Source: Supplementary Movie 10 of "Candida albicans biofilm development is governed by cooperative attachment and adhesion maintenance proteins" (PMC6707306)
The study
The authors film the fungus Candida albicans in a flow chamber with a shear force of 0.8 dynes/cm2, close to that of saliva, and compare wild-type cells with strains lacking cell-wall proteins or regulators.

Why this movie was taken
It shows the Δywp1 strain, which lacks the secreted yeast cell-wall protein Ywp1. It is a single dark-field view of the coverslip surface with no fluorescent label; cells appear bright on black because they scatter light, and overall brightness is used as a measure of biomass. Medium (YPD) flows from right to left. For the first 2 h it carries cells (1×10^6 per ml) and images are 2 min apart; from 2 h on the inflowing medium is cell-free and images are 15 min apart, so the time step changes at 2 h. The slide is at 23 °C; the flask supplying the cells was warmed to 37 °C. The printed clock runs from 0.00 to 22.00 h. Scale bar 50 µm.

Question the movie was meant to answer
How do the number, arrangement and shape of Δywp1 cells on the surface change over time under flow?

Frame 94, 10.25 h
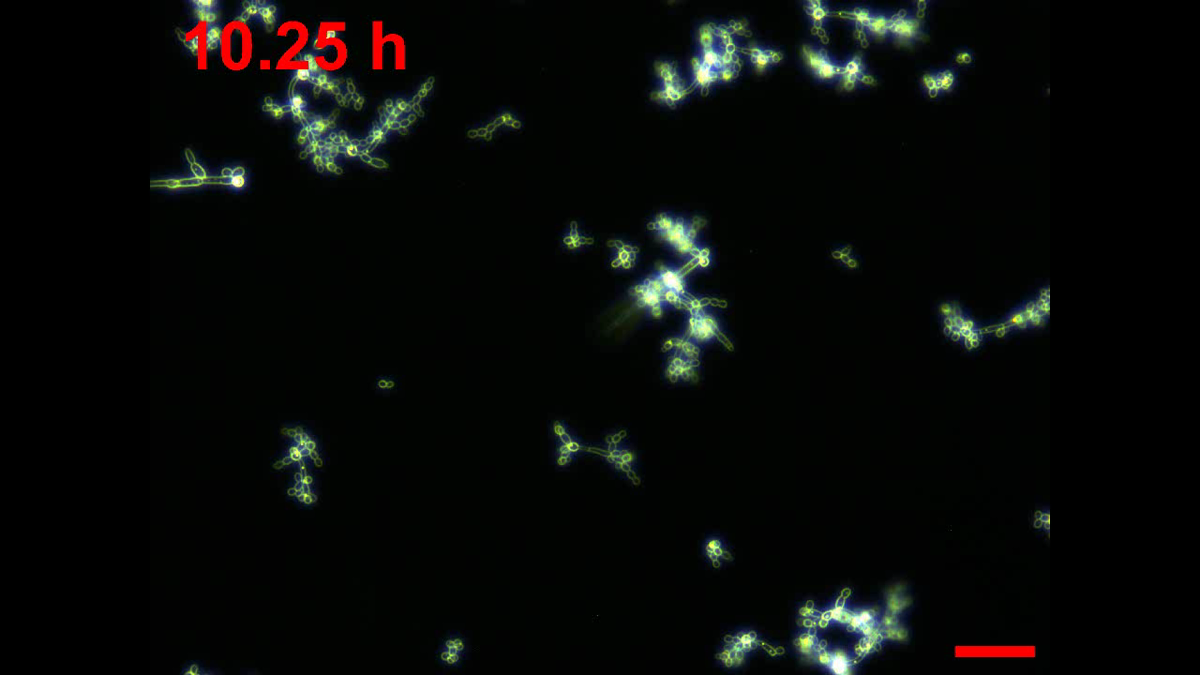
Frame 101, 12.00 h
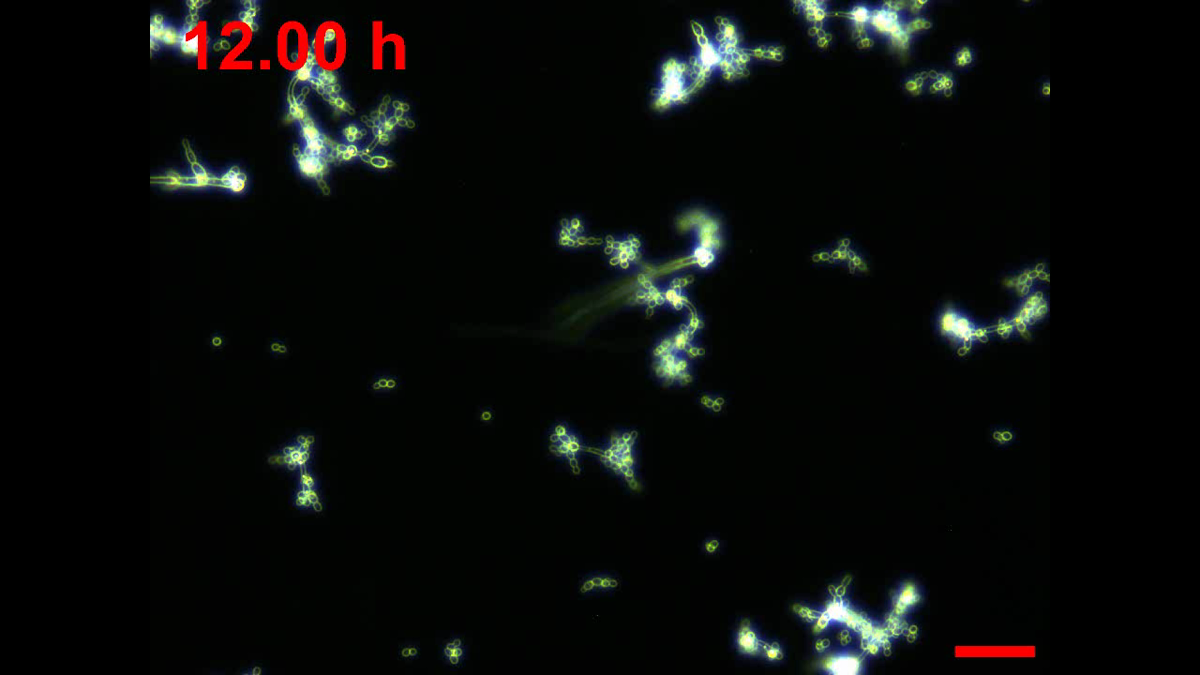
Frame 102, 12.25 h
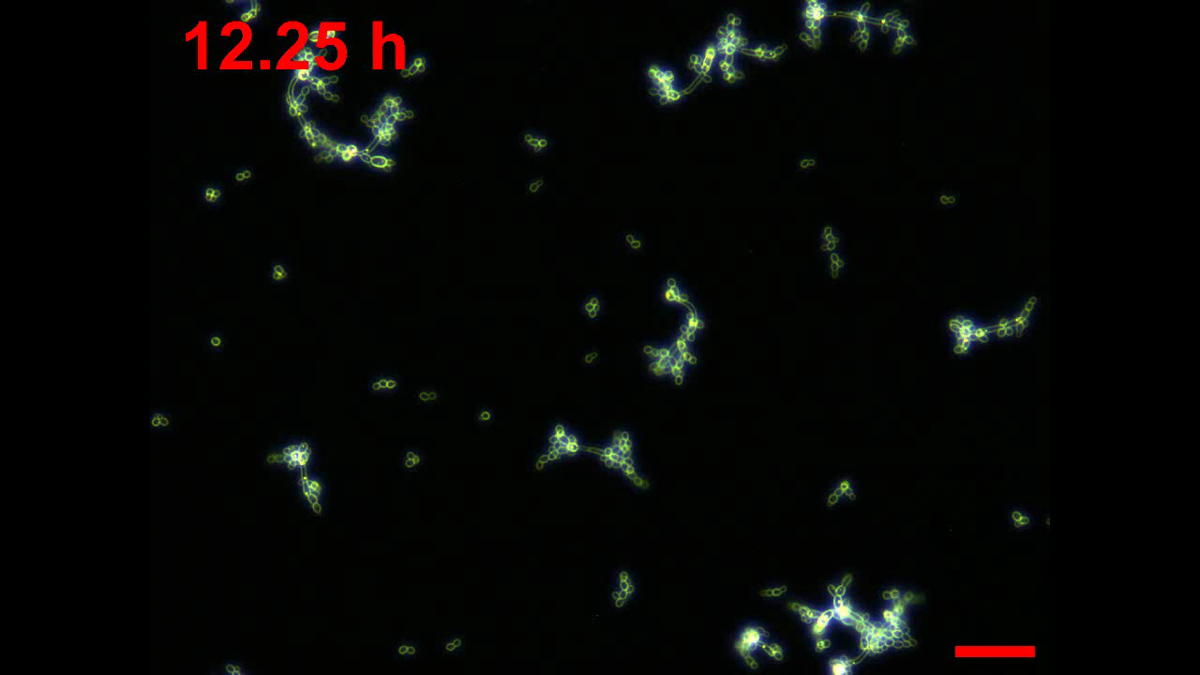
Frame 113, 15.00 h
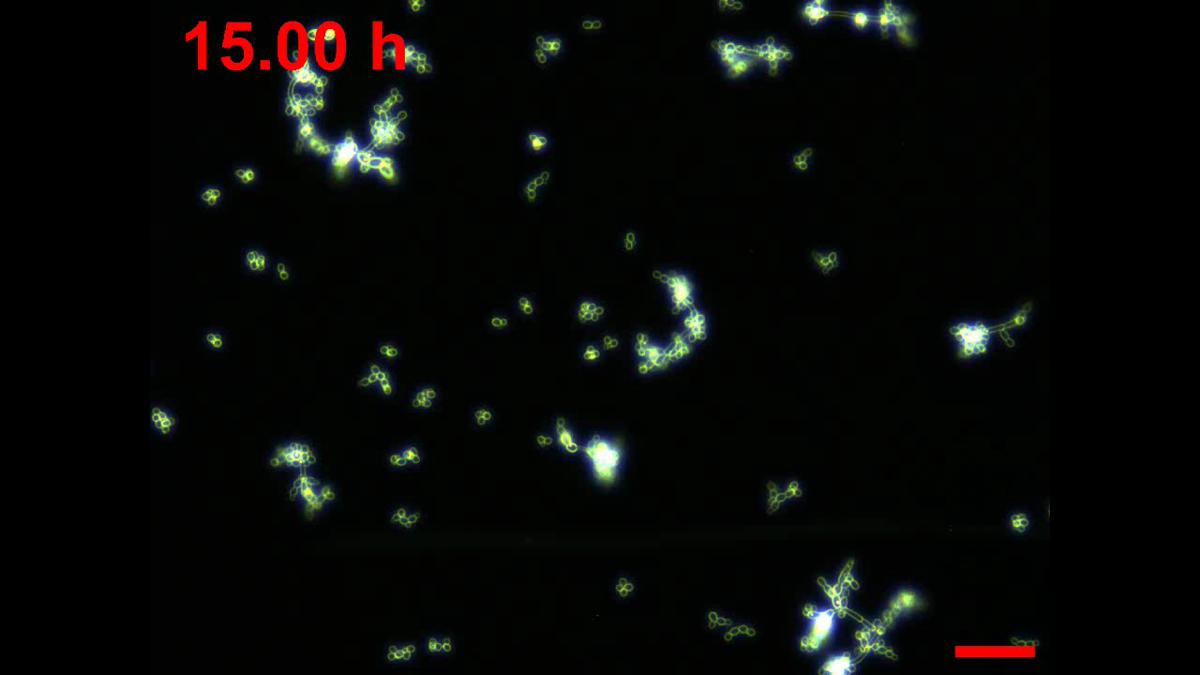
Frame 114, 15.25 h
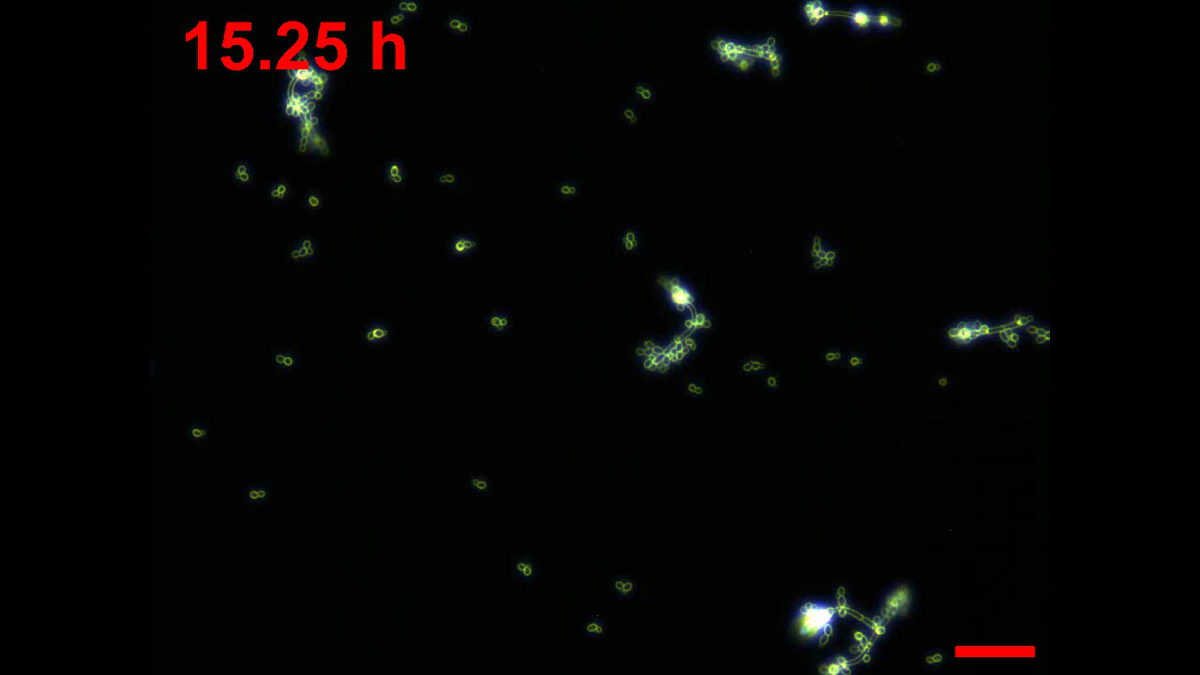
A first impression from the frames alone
Turnover steps may follow a hidden rhythm of about 1.5 h. Seen: from 9.25 h on, the listed steps fall within one 15-min frame of 9.25 h plus multiples of 1.5 h. Smaller rearrangements at 10.75 h (mid-field clump unfolds) and 13.75 h (upper cluster loses a piece) fall on the same grid. The earlier steps fit less well: 7.50 h is one frame off and 5.50 h does not fit, although a milder loss by 6.25 h does. Inference: a recurrent flow event (pump, reservoir, bubble release) could be setting when cells leave and land, with attachment strength deciding only which cells survive. A biological cycle of growth to a critical drag is possible but would not readily synchronise small flat groups with tall ones. The pattern was found after the fact from few events, so chance is a real explanation.

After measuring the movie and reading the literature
Yeast turnover comes in jolts, without 1.5-h rhythm
In this flow-chamber movie yeast cells leave and land largely in a few sudden whole-field jolts, and similar jolts appear in three of five other strains' movies, but a 1.5-hour beat is not established; the cause is untested and irregular flow disturbances are the leading guess.

The first reader saw Δywp1 cells leave and arrive in sudden steps and suspected a 1.5-h rhythm. The steps are real; the rhythm is not established. The cause cannot be tested here, since no pressure, pump or bubble record is available.

I measured area lost and newly occupied between all frame pairs. Large losses fall at 5.0, 5.5, 7.5, 9.25, 12.25, 15.25, 16.5-16.75 and 21.0 h, with smaller exchanges at 17.75-18.0, 19.25 and 20.0 h. From 15.5 h, 97% of loss falls in frames losing over 4%, and 19 of 27 frames lose under 1%; earlier there is more background loss. Registration is sub-pixel.

The grid fails at 18.25 and 19.75 h, where almost nothing happens, and at 10.75 and 13.75 h loss is no higher than in neighbouring frames. Six of eight merged events lie within one frame of the grid, where chance gives four. Evidence for periodicity swings with the event list: any-period p is below 0.05 in three of six lists and 0.32-0.74 in the others. Fixed at 1.5 h it is below 0.05 in five of six, but that period came from these data. Folding the whole record finds nothing significant. One of five other movies (Δefg1, five events) gives p = 0.01; the rest do not.

Joint loss-and-landing jolts recur in three of five other movies: WT, Δhyr1 and Δefg1. Δhwp2 is too sparse; Δbcr1 loses cells mainly steadily. Event times match Δywp1 about as often as chance overall (7 against about 7.3), though Δefg1 matches 3 of 5.

Staying cells dim in 14 of 15 Δywp1 event frames, while dimming occurs in about 3 of 65 others, and in 6 of 7 WT events. This could reflect flattening or simply loss of overlying cells. Lost and gained material is most often offset downstream (11/13, 8/8, 4/4), but the averaged asymmetry is within the null for Δywp1 and weak for Δhyr1. A bubble or surge is my inference; controlled bubbles do strip and rearrange bacterial biofilm. Growth of tall clumps may set how much is lost.

The paper, as read, does not report these events. Figs 1 and 5 plot averages and cumulative curves, used because frame-to-frame values were erratic. The group's earlier paper describes continuous detachment and seeding. What remains is a methodological caution from single movies, needing replicates and a pressure log or bubble trap.

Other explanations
1. Rhythm near 1.5 h, about 8%. For: largest late losses (9.25, 12.25, 15.25, 16.75 h) on the grid; fixed-period p 0.0005-0.035 in 5 of 6 lists; 3 of 6 lists have any-period p < 0.05. Against: nothing at 18.25 and 19.75 h, off-grid events, earlier events do not fit, folded record not significant, not shown in WT.
2. Growth to a critical drag, then sloughing, about 15% as sole cause. For: biomass and clumps build before 7.5 h; 12.25 and 15.25 h follow bright clumps; late weak adhesion of Δywp1. Against: small flat groups go in the same frame and new cells land in it; WT does likewise when sparse. It may set how much is lost.
3. Aggregates shed upstream knock off and seed cells, about 10%. For: a large clump sits at 20.50-20.75 h just before the 21.00 h landings; PMC5715965 reports seeding from upstream. Against: turnover spans the field rather than a track (by eye).
4. Camera, stage, focus or splice artefact, about 2%. Against: sub-pixel registration and persistent cells in place.
A shared external clock between movies: exact event-frame matches with Δywp1 are WT 1, Δhyr1 2, Δhwp2 0, Δefg1 3, Δbcr1 1; total 7 against about 7.3 expected (worked by hand from the times). Δefg1 alone (3 of 5 events, about 0.9 expected, p about 0.03 uncorrected for five movies) leans the other way.

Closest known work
Nearest, opened in part: PMC5715965, same group and flow system, with a pulsation damper; describes continuous detachment and seeding, including colonies from cells shed upstream. Left as new: that turnover in these movies is concentrated in single-frame joint loss-and-landing events. 
PMC5460265 (passages opened): a controlled air bubble removes or rearranges young P. aeruginosa biofilm, depending on age. Same: abrupt stripping with rearrangement. Differs: deliberate bubble, bacteria.
PMC2647545 (passages opened): C. albicans early biofilm abruptly loses adhesion and is displaced by 8-9 h. Differs: silicone tube with bubble trap, one process rather than repeated exchange.
PMC4511412 (search abstract only): modelled discrete sloughing versus continuous dispersal. PMC2847914 (search abstract only): C. albicans dispersion in flow.

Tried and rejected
Drift or splice (at most about 0.8 px). Suspended-cell streaks at events: no consistent rise. One common drag distance: peaks weak and variable. Folded 1.5-h profile: not significant. Shared event times: 7 matches against about 7.3 expected, by hand from a check. The detector finds visible events (54% at 7.50 and 15.25 h), so near-zero values at 18.25 and 19.75 h count. Not run: direction and dimming tests in Δefg1; replicate runs (none supplied); pressure or bubble records (none available).

